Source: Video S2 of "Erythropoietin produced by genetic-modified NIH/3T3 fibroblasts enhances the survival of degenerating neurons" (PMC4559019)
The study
The authors made a mouse fibroblast line, EPO-3T3-EGFP, that overexpresses erythropoietin (EPO), and test its conditioned medium on PC12-INT-EGFP cells, a PC12 line overexpressing the neuronal intermediate filament protein α-internexin fused to EGFP, used as a cell model of neurodegeneration.

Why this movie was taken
It is a control condition in a set of five (3T3, 3T3-EGFP and EPO-3T3-EGFP conditioned media, recombinant human EPO, vehicle). After 6 days of NGF to induce neuronal differentiation, the cells received 50% v/v medium conditioned by 3T3-EGFP fibroblasts, which carry the EGFP vector without the EPO insert. Single panel: bright-field (grey) merged with green fluorescence; green is the α-internexin-EGFP fusion protein inside the PC12 cells. The fibroblasts themselves are not filmed. Stated imaging: every 20 min for 48 h, played at 10 images/s; the file has 170 frames, more than that predicts, so exact frame times are unsure. No clock or scale bar is visible.

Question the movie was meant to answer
How do cell morphology and the distribution of α-internexin-EGFP behave over time in this control medium?

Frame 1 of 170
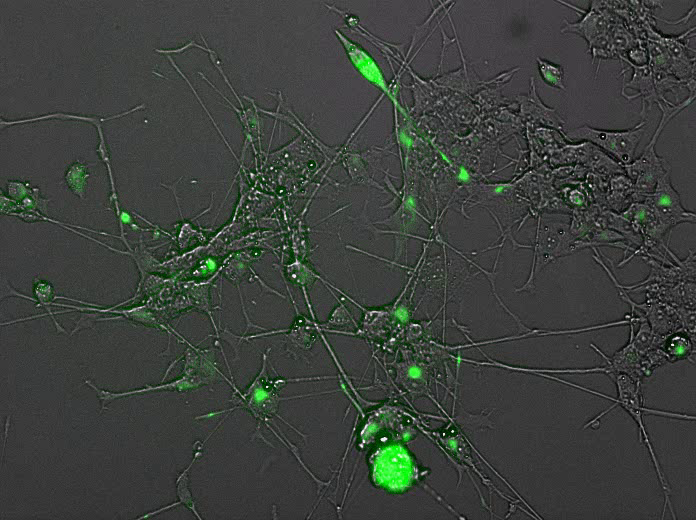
These are PC12 cells, rat chromaffin-tumour cells that stop dividing and grow neurites when NGF activates TrkA. They also carry excess α-internexin, a neuronal intermediate filament protein that normally assembles into a stable scaffold in the cell body and axon. In other work, overproduced α-internexin outruns orderly assembly and transport, piles up in cell bodies and neurites, and can lead to degeneration. The EGFP tag reports where the protein sits, but not whether it is filamentous. The movie asks how these cells fare in fibroblast medium without the EPO transgene, the baseline for judging EPO.

Six days of NGF have worked: clustered cell bodies send out long, branching neurites that bridge neighbouring clusters. α-Internexin load varies widely, with many cells barely above background. Several hold one compact, bright mass in the soma, probably an inclusion beside the nucleus, although a still image cannot exclude a nuclear position. One spindle-shaped cell is filled with the protein and carries it into a long process with bright swellings, suggesting local accumulation along the neurite. A very bright, rounded cell beside a cluster lacks obvious neurites of its own and may be overloaded, detaching or dying. So the culture is differentiated but already unevenly burdened with α-internexin.

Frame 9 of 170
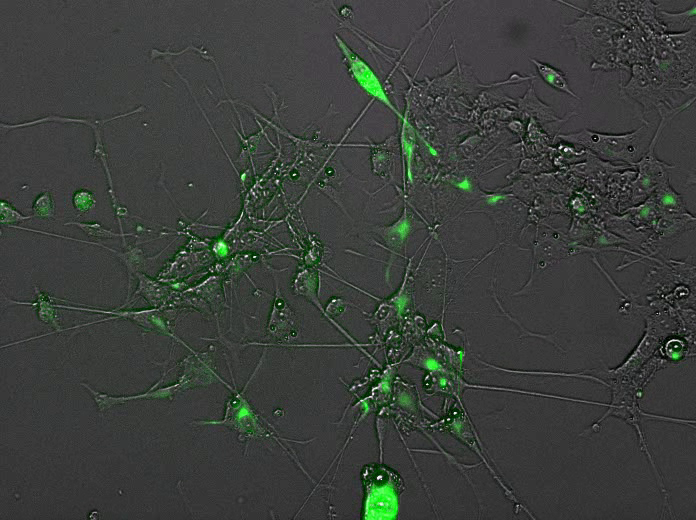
The culture is remodelling quickly: somata move while some neurites withdraw and others hold. The overloaded, very bright cell pulls out of the central cluster, fastest in the first few frames, and stays linked to it by a stretched stalk. It changes shape as it goes, which argues against my suggestion that it is simply detaching or dying. Active traction or tension in the stalk could be moving it.

The long neurite that bridged to the right-hand cluster loses its far contact and shortens back toward the central cluster until it disappears. The α-internexin-bearing cell left of that cluster also loses its link, leaving a small bead. Probably adhesion failed and actomyosin tension drew them in, as in neurite retraction elsewhere. The spindle cell's process pulls back from its terminal swelling, leaving bright material behind, either a severed fragment or a neighbouring cell.

Several compact α-internexin masses persist and travel with their somata. In one cell the signal flanks a dim round area, probably the nucleus, favouring a juxtanuclear deposit there.

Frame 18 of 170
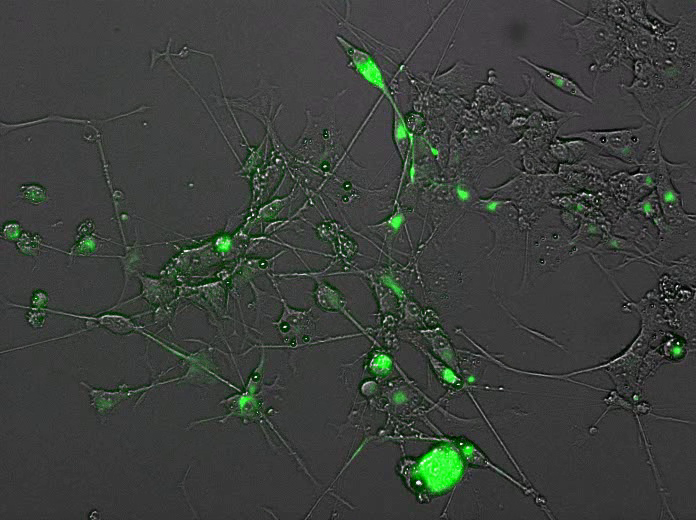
Tension and contraction dominate this interval. The most overloaded cell drifts farther out until only its edge remains in view, then returns as a rounded cell, most abruptly between frames 13 and 15. Its stalk disappears, and it ends beside a smaller α-internexin-bearing cell. Release of its outer attachment and recoil of a taut stalk would fit, though that attachment was out of view. Dark blebs now fringe it, so my earlier case against detachment or death was too strong.

In the central cluster, an irregular cell gathers its α-internexin, rounds up and becomes bright throughout; rounding packs the protein into a thicker profile, so the gain need not mean new synthesis. A neighbour instead elongates, carrying its compact mass near one end. The lower remaining bridge to the right-hand cluster breaks late, while the upper one holds.

The small rounded cells on the left become lobed and granular, perhaps through apoptotic blebbing, so stress extends to weakly labelled cells.

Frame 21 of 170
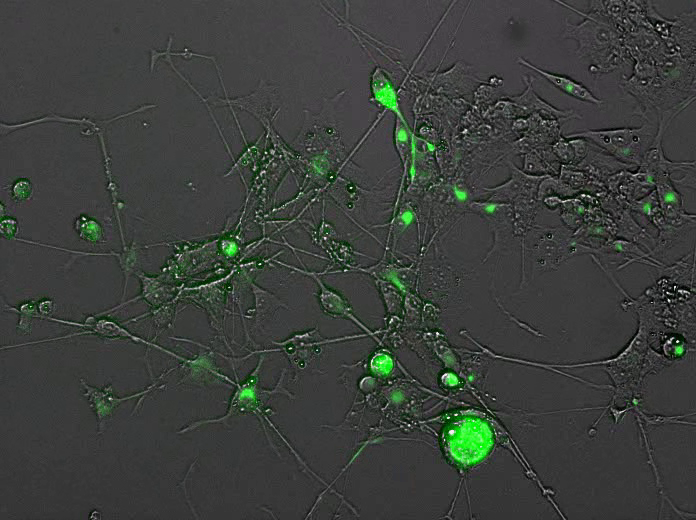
Rounding dominates this interval. The most overloaded cell loses its fringe of blebs by frame 20 and becomes a nearly smooth sphere, moving back toward the cluster and covering the smaller α-internexin-bearing cell beside it. Blebs can be drawn back when cortical actin and myosin reassemble beneath them. Their loss here weakens the case for committed apoptosis, although a smooth sphere could also be a poorly attached or swelling cell.

The elongated neighbour now rounds up too, mostly between frames 19 and 20. Its compact α-internexin mass stays on one side of the soma, so the deposit holds together while the cell contracts around it. The spindle cell pulls in its pointed free tip and its soma slides toward the cluster, probably as tip adhesion fails and the anchored process takes the load.

The weakly labelled cells on the left shift and partly smooth out, so my reading of apoptotic blebbing there was premature. Most neurites of the network still hold.

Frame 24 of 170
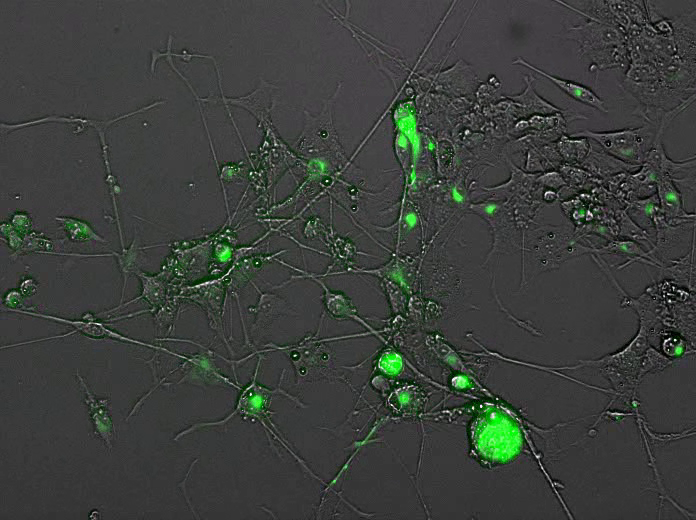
The cells keep redistributing themselves along their neurites, with contraction in some and re-spreading in others. The spindle cell translocates its soma into its anchored process, which shortens and thickens as α-internexin fills it; probably myosin pulls the cell body in while the far end holds. In a process below the central cluster, two α-internexin swellings come into view by frame 22 and move toward the cell bodies. They move together, more like a retracting process than independent cargo, though retrograde transport remains possible.

The flat cell under the rounded one contracts abruptly between frames 23 and 24, and its α-internexin patch looks denser as it does. The most overloaded cell moves outward against a neurite bundle and regrows blebs, so the smoothing I noted was temporary and its fate is still open.

On the left, one weakly labelled rounded cell stretches into a spindle, showing that rounding is reversible there. Below it, another drops its side contacts and elongates.

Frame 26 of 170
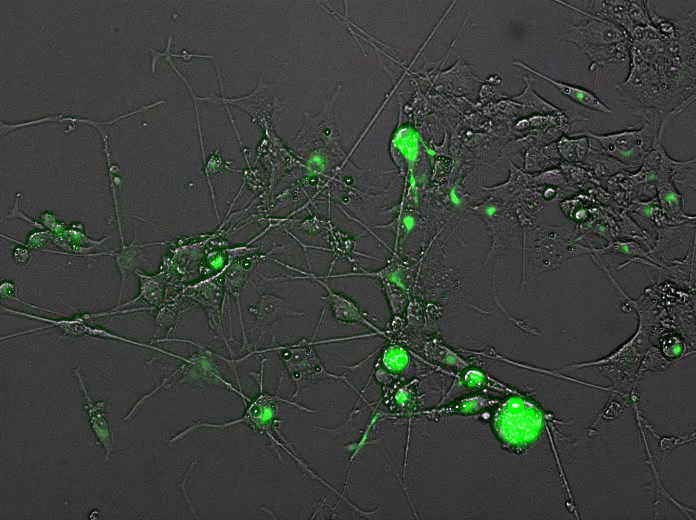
The cells keep pulling themselves along their processes. The spindle cell drops its upper reach and packs its α-internexin into a compact teardrop lower on the process, continuing its soma translocation. Below the cluster, the two α-internexin swellings advance toward the cell bodies, roughly keeping their spacing, while the signal-bearing stretch shortens. That strengthens the case for retraction over independent cargo transport.

The most overloaded cell moves farther along the neurite bundle, uncovering an α-internexin-bearing spindle cell, probably the smaller neighbour it had covered. A round bulge now stands at its upper edge. It is the same strongly refracting sphere, a dark disc with a bright focus in bright field, that the cell has carried since at least frame 9, now at the rim. A vacuole, droplet or bleb that bends the cell's own signal fits better than a fresh bleb filling with protein or a second cell. The flat cell with the central patch contracts further and is ringed by blebs, so its stress is deepening.

On the left, the newly stretched cell rounds up by frame 25 and joins the neighbouring group, so its re-spreading was brief.

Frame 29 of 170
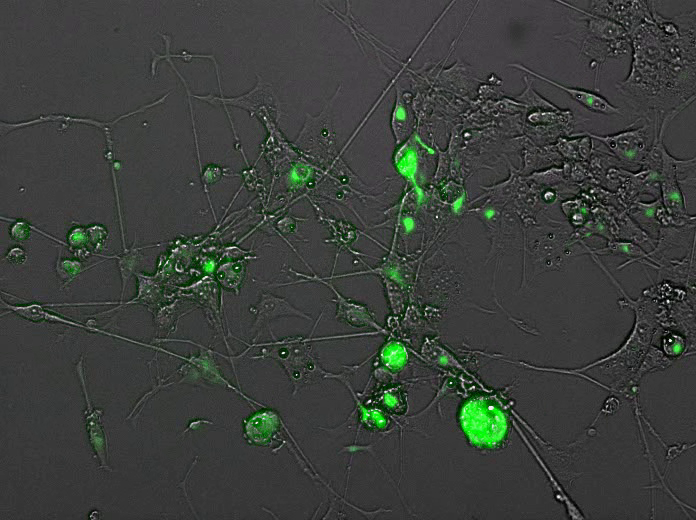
Contraction takes over again, and one loaded cell probably bursts. The small bright cell beside the most overloaded cell enlarges at frame 27 as its compact α-internexin spreads toward its rim; by 28 it is a flat, granular remnant, and its signal drops by more than four-fifths in that one interval. Swelling followed by membrane rupture and protein leakage explains this better than slipping behind its neighbour, although neither membrane failure nor leakage is reported directly.

The spindle cell on the other side is pulled away between frames 26 and 27, then merges with the signal-bearing process below the cluster by frame 29, leaving a fragment behind. That process was probably its own, so the tip was holding while the soma moved to it, which corrects my reading of retraction into the cluster.

The multipolar cell at lower left rounds up in frames 28-29, shedding a neurite remnant. Its compact α-internexin mass gives way to a dimmer, more even signal: the deposit may have dispersed, or turned out of focus as the cell rounded.

The most overloaded cell looks smooth-edged by frame 28 because its refracting sphere slides from the rim onto its face. Higher up, the teardrop cell slides down, uncovering a second α-internexin mass, probably in a separate slender cell. On the left, the clump separates into rounded cells.

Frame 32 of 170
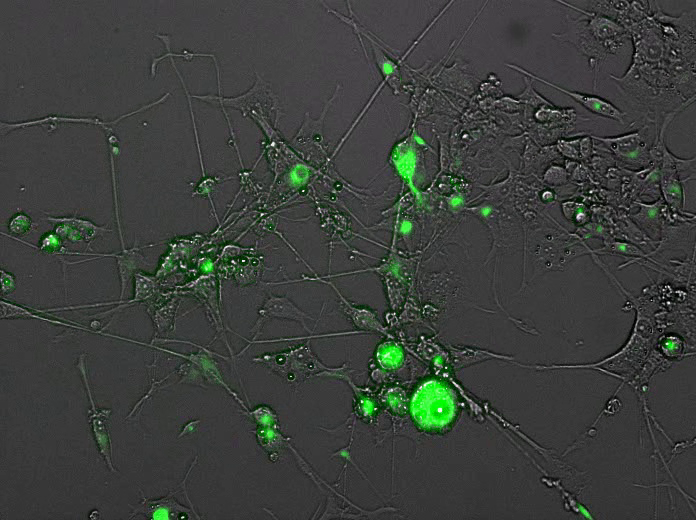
At least one cell appears to divide, so NGF has not made every cell postmitotic. The rounded cell at lower left splits into two blebbing lobes between frames 29 and 30, and by frame 31 they are two similar cells, each with a compact α-internexin signal. I read its earlier rounding as stress-related contraction; mitotic rounding now fits better. Intermediate filaments often disassemble in mitosis through kinase phosphorylation, which could explain the diffuse signal before the split and its reconcentration in both daughters, although focus may contribute.

A thick process beside the most overloaded cell lets go of its distant end and recoils with a bulbous tip, leaving a thin strand. The overloaded cell moves back toward the cluster meanwhile, perhaps pulled by the same tension; it remains round and bright, so rupture is not evident.

Higher up, the slender cell glides away from the teardrop cell along the long neurite, confirming they are separate. Its compact α-internexin mass travels intact.

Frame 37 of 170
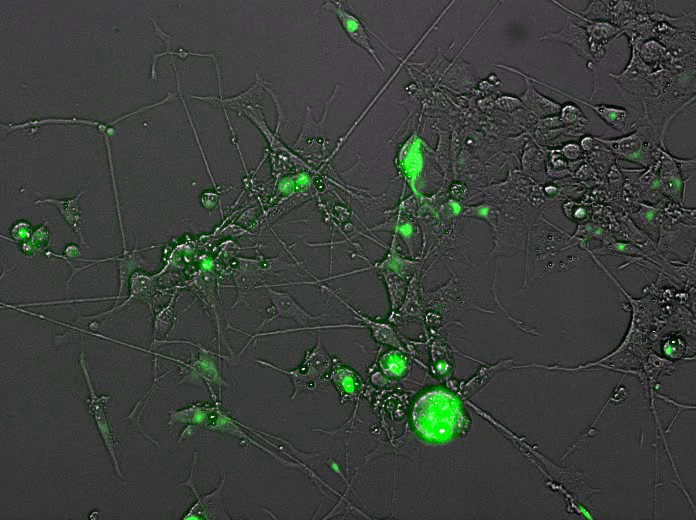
The two cells from the lower-left division reattach and spread, which strengthens the mitotic reading. They lose their rounded outlines mainly in frames 33-35, flattening along the neurite while their α-internexin becomes broader and dimmer, as expected when a thick rounded cell thins out. In the upper cluster, a second cell probably divides. Its α-internexin ring outlines a dark nucleus until frame 32, fills that area at 33, parts along a cleft at 34-35 and ends as two equal round bodies at 36. Crowding hides the cell border, so the cleavage furrow is inferred from the signal.

Beside the most overloaded cell, the flat cell with the central patch takes a different course. Its compact mass turns diffuse at frames 32-33 as the cell becomes a smooth sphere, which enlarges and dims through 35. At 36 it is abruptly granular and has lost about two-thirds of the remaining signal. Swelling and leakage through a failing membrane fit this sequence, which resembles the loss of the small bright cell at 27-28; mitotic rounding with dispersed filaments is less likely. Its other neighbour elongates toward the flat multipolar cell, carrying its compact mass intact, so rounding is reversible even in a loaded cell.

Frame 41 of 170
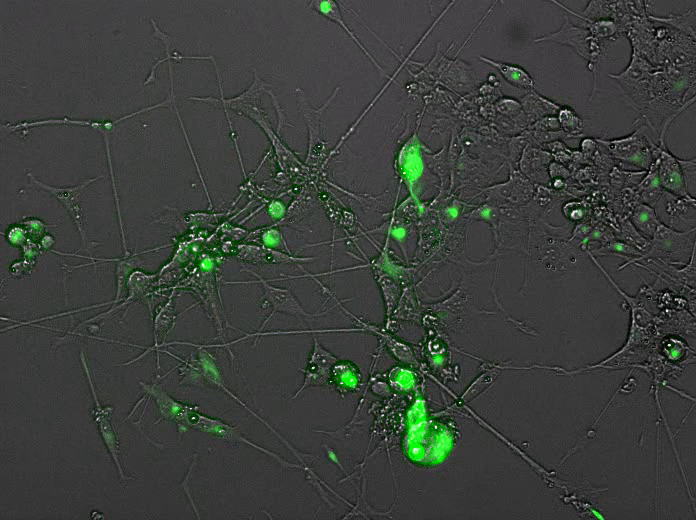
The most overloaded cell loses its spherical form, so its cortex can no longer hold an even shape against internal pressure. Its edge dents by frame 38, lobes push out below in frames 39-40, and by frame 41 it is a bent body with a long arm. α-Internexin fills every lobe and stays bright, which argues against gross leakage. Actomyosin contraction squeezing cytoplasm into large blebs is probable, although an abnormal division or an overlapping second cell could look similar.

Its granular neighbour neither regains signal nor yields daughters, strengthening the case for death over mitosis. The loaded cell beside the flat multipolar cell rounds up again with its compact mass intact, while the multipolar cell withdraws its long process.

In the upper cluster, the two paired signal-bearing bodies separate and move down the neurites as distinct round cells. That is consistent with division, but does not prove it. The lower-left daughters continue to elongate.

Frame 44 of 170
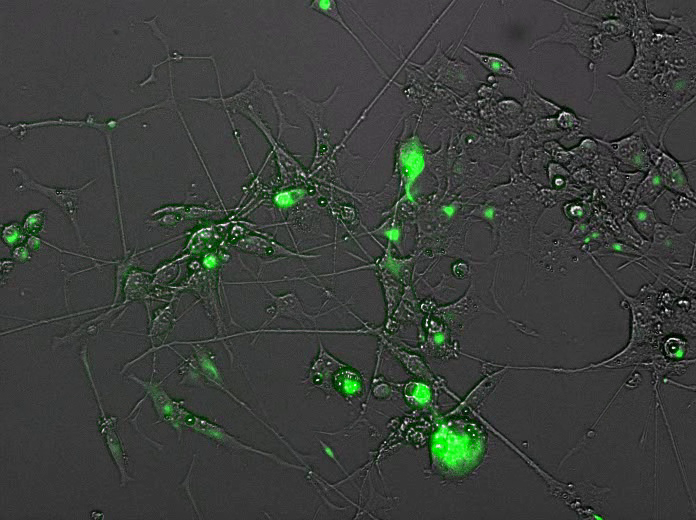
The most overloaded cell takes its long arm back in, so the bending was a reversible deformation and not fragmentation. The arm shortens and broadens through frames 42-43, and by frame 44 α-internexin fills one broad, fringed body, with a tapering neck toward the smaller loaded cell. Its signal is softer-edged and more spread out, which fits cytoplasm flowing back as the cell flattens, although focus could contribute. An overlapping second cell, now hidden, remains possible.

Its granular neighbour is drawn into a denser body with strands trailing toward the lower left, but it gains no α-internexin signal. Thin neurites already lay there, so strands stretched between them and a passive remnant explain the shape at least as well as re-spreading.

In the upper cluster, the two signal-bearing bodies come back together, touch by frame 43, and become one elongated profile at frame 44. They may be overlapping daughters re-spreading along the neurites; fusion cannot be judged. Nearby weakly labelled cells also flatten and lengthen, so recovery is not confined to heavily loaded cells.

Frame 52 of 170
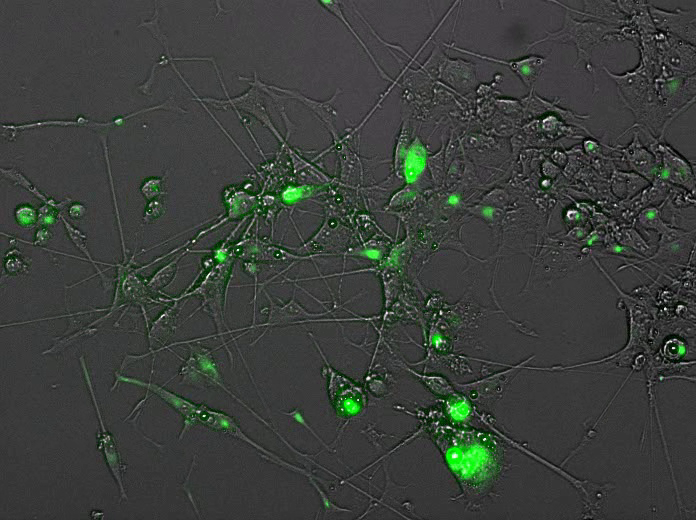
The most overloaded cell spreads on the substrate while keeping its α-internexin in a granular central pool. The dense-looking sphere beside that pool is the refracting body it has carried since at least frame 9. It looks empty at frame 45 and bright again from 46, which a solid inclusion should not do, so a vacuole, droplet or persistent bleb bending the neighbouring signal is likelier. The cell becomes wedge-shaped, narrowing toward its granular neighbour, which is now pressed against it with little signal of its own; a remnant is likelier than a re-spreading cell, although the material may belong to the overloaded cell.

The multipolar cell nearby drops its side contacts by frame 47 and draws up with its rounded partner into one teardrop outline, probably as actomyosin tension overcomes adhesion. The partner's compact mass stays intact.

Two weakly labelled cells leave the central cluster together: from frame 47 a rounded one sits beside a slender one, and by frame 50 both are rounded and joined by a thin strand. Because they are distinct before both rounded, a division at frames 49-51 is not needed; stress rounding fits.

The lower-left daughters instead align into a long spindle profile, with α-internexin extending into their processes, so adhesion and outgrowth persist there.

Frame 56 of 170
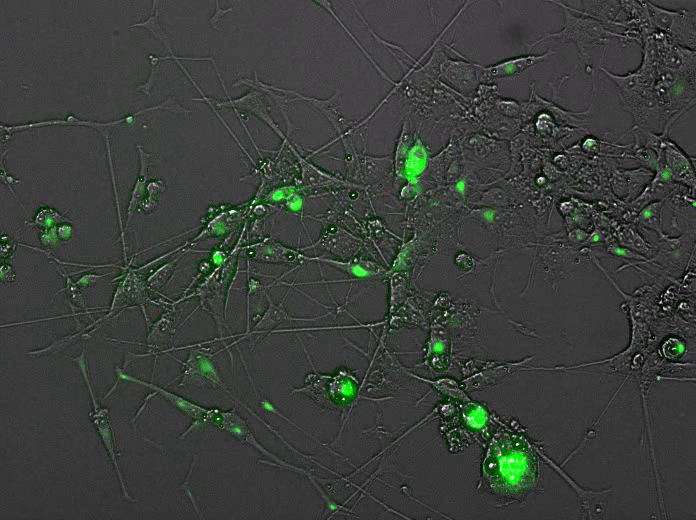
The most overloaded cell rounds up again and lets go of its granular neighbour, probably as cortical contraction overcomes its attachments. It stays wedge-shaped through frame 55, then at frame 56 becomes a compact, blebbed body with bright central α-internexin. The granular material stays behind beside the smaller loaded cell, so it is probably a separate, failing cell or shed debris.

Its sharply bounded sphere goes dark at frame 53, is bright at 54-55, and is dark-centred at the cell's edge at 56. This switching repeats what it did at 45 and supports a vacuole, droplet or bleb refracting the signal.

The teardrop outline separates again into a spherical loaded cell, its compact mass intact, and a ruffled partner. The weakly labelled cell beside them stretches out at frame 54 and has rounded up beside the smaller loaded cell by 55, showing rapid translocation.

In the central cluster, the elongated loaded profile rounds up, then resolves into two signal-bearing bodies from frame 55. The presumed daughters that merged at 44 had most simply overlapped and not fused. On the left, one of the two weakly labelled cells elongates at 54-55, favouring recovery. The other is a smooth sphere at 55 and waisted at 56, possibly starting to divide.

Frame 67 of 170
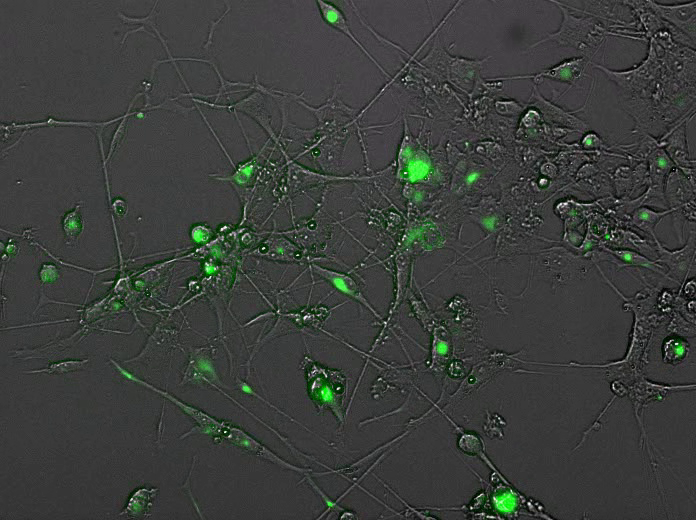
Cells now disperse along their neurites, with traction sorting them into moving and re-spreading groups. The most overloaded cell travels down its neurite bundle and out of view by frame 65, so its fate stays open; the bright cell left near the edge is its smaller loaded neighbour. That neighbour follows the same path with its α-internexin still concentrated, and a weakly labelled spindle cell trails it and balloons into a teardrop. The granular material travels with the neighbour, so it is attached, not left behind as I suggested.

The heavily loaded teardrop cell higher up, formerly the bright spindle cell, re-spreads in place. Its tapered outline gives way mainly at frames 60-63 to a broad, many-sided cell with α-internexin gathered in a bright core, so it has recovered adhesion after hauling in its soma. The spherical cell within the multipolar pair also extends a tapering process from about frame 58, and α-internexin enters it by frame 60, another recovery.

In the central cluster, the two signal-bearing bodies move apart as separate cells; one spreads short processes, while the other slides down the bundle and stays round. On the left, the waisted weak cell is two adjacent bodies at 57, so division remains possible. Between frames 63 and 65 the long neurite below the cluster is lost as a granular soma recoils along its path, probably after its far end detached.

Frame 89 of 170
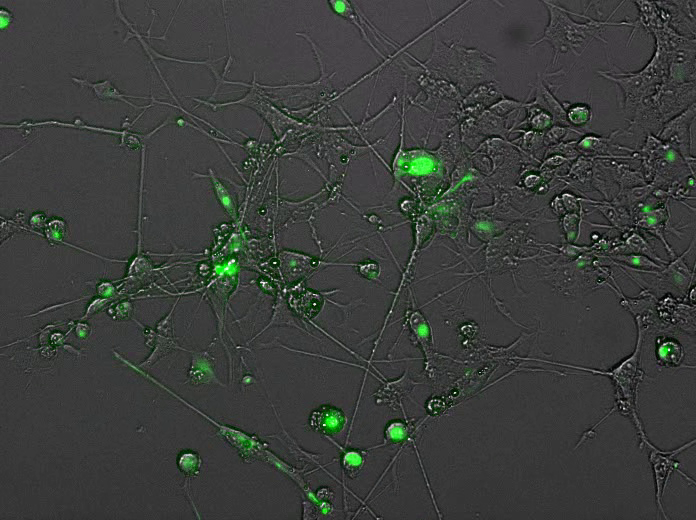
Loaded cells now migrate along the neurites and then round up, so translocation and loss of spreading go together. The spindle cell below the central cluster slides outward with its compact α-internexin mass intact, fastest between frames 71 and 78, then becomes a sphere by frame 89. A second loaded cell, entering at the lower edge by frames 69-71, comes up the neurites and rounds beside it. Its bright area is only about a seventh of the most overloaded cell's at frame 60, so it is probably a different cell; the smaller loaded neighbour itself leaves view by frame 85.

The multipolar pair's loaded cell rounds, stretches into a spindle at frame 85, then rounds again with blebs, so the recovery I inferred did not last. Its granular partner probably pulls away toward the cluster.

In the central cluster, two loaded bodies gather into one irregular bright mass by frame 78; crowding or overlap is likelier than fusion. To its left, flattened cells round up from about frame 82, while the lower-left spindle profile holds its shape.

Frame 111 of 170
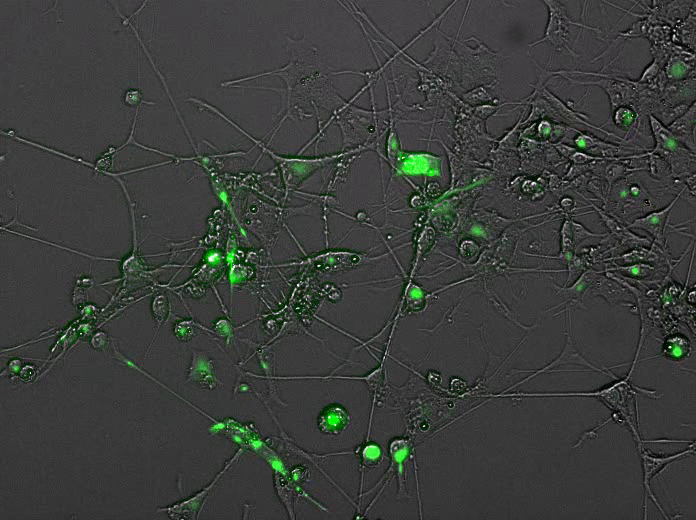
The lower-left spindle profile gathers α-internexin while keeping its elongated shape. A bright streak at its lower end is drawn inward at about frames 90-97 and becomes a dense mass in the body, while patches strengthen progressively farther along, so that by frame 110 the profile's total signal is about four times that at 89. Redistribution within the body cannot supply all of this. Material pulled in from beyond the lower end supplies part, whether it was a daughter's process or another cell; synthesis, thickening and crowding may add to it. The patches need not be aggregates. The opposite long process meanwhile dims to a thin strand with one distant bead.

Of the three rounded loaded cells below the cluster, one stretches into a teardrop from frame 100, drawing its formerly compact mass toward a process, so a loaded deposit can deform. The second stays spherical. The blebbed third seems to carry a process at frames 93-100 that shrinks to a nub by 104 and disappears, unless it was a neighbour's neurite. A weaker rounded cell at lower left re-spreads by frame 96, so rounding remains reversible.

In the central cluster, the bright mass resolves into separate bodies, supporting overlap over fusion.

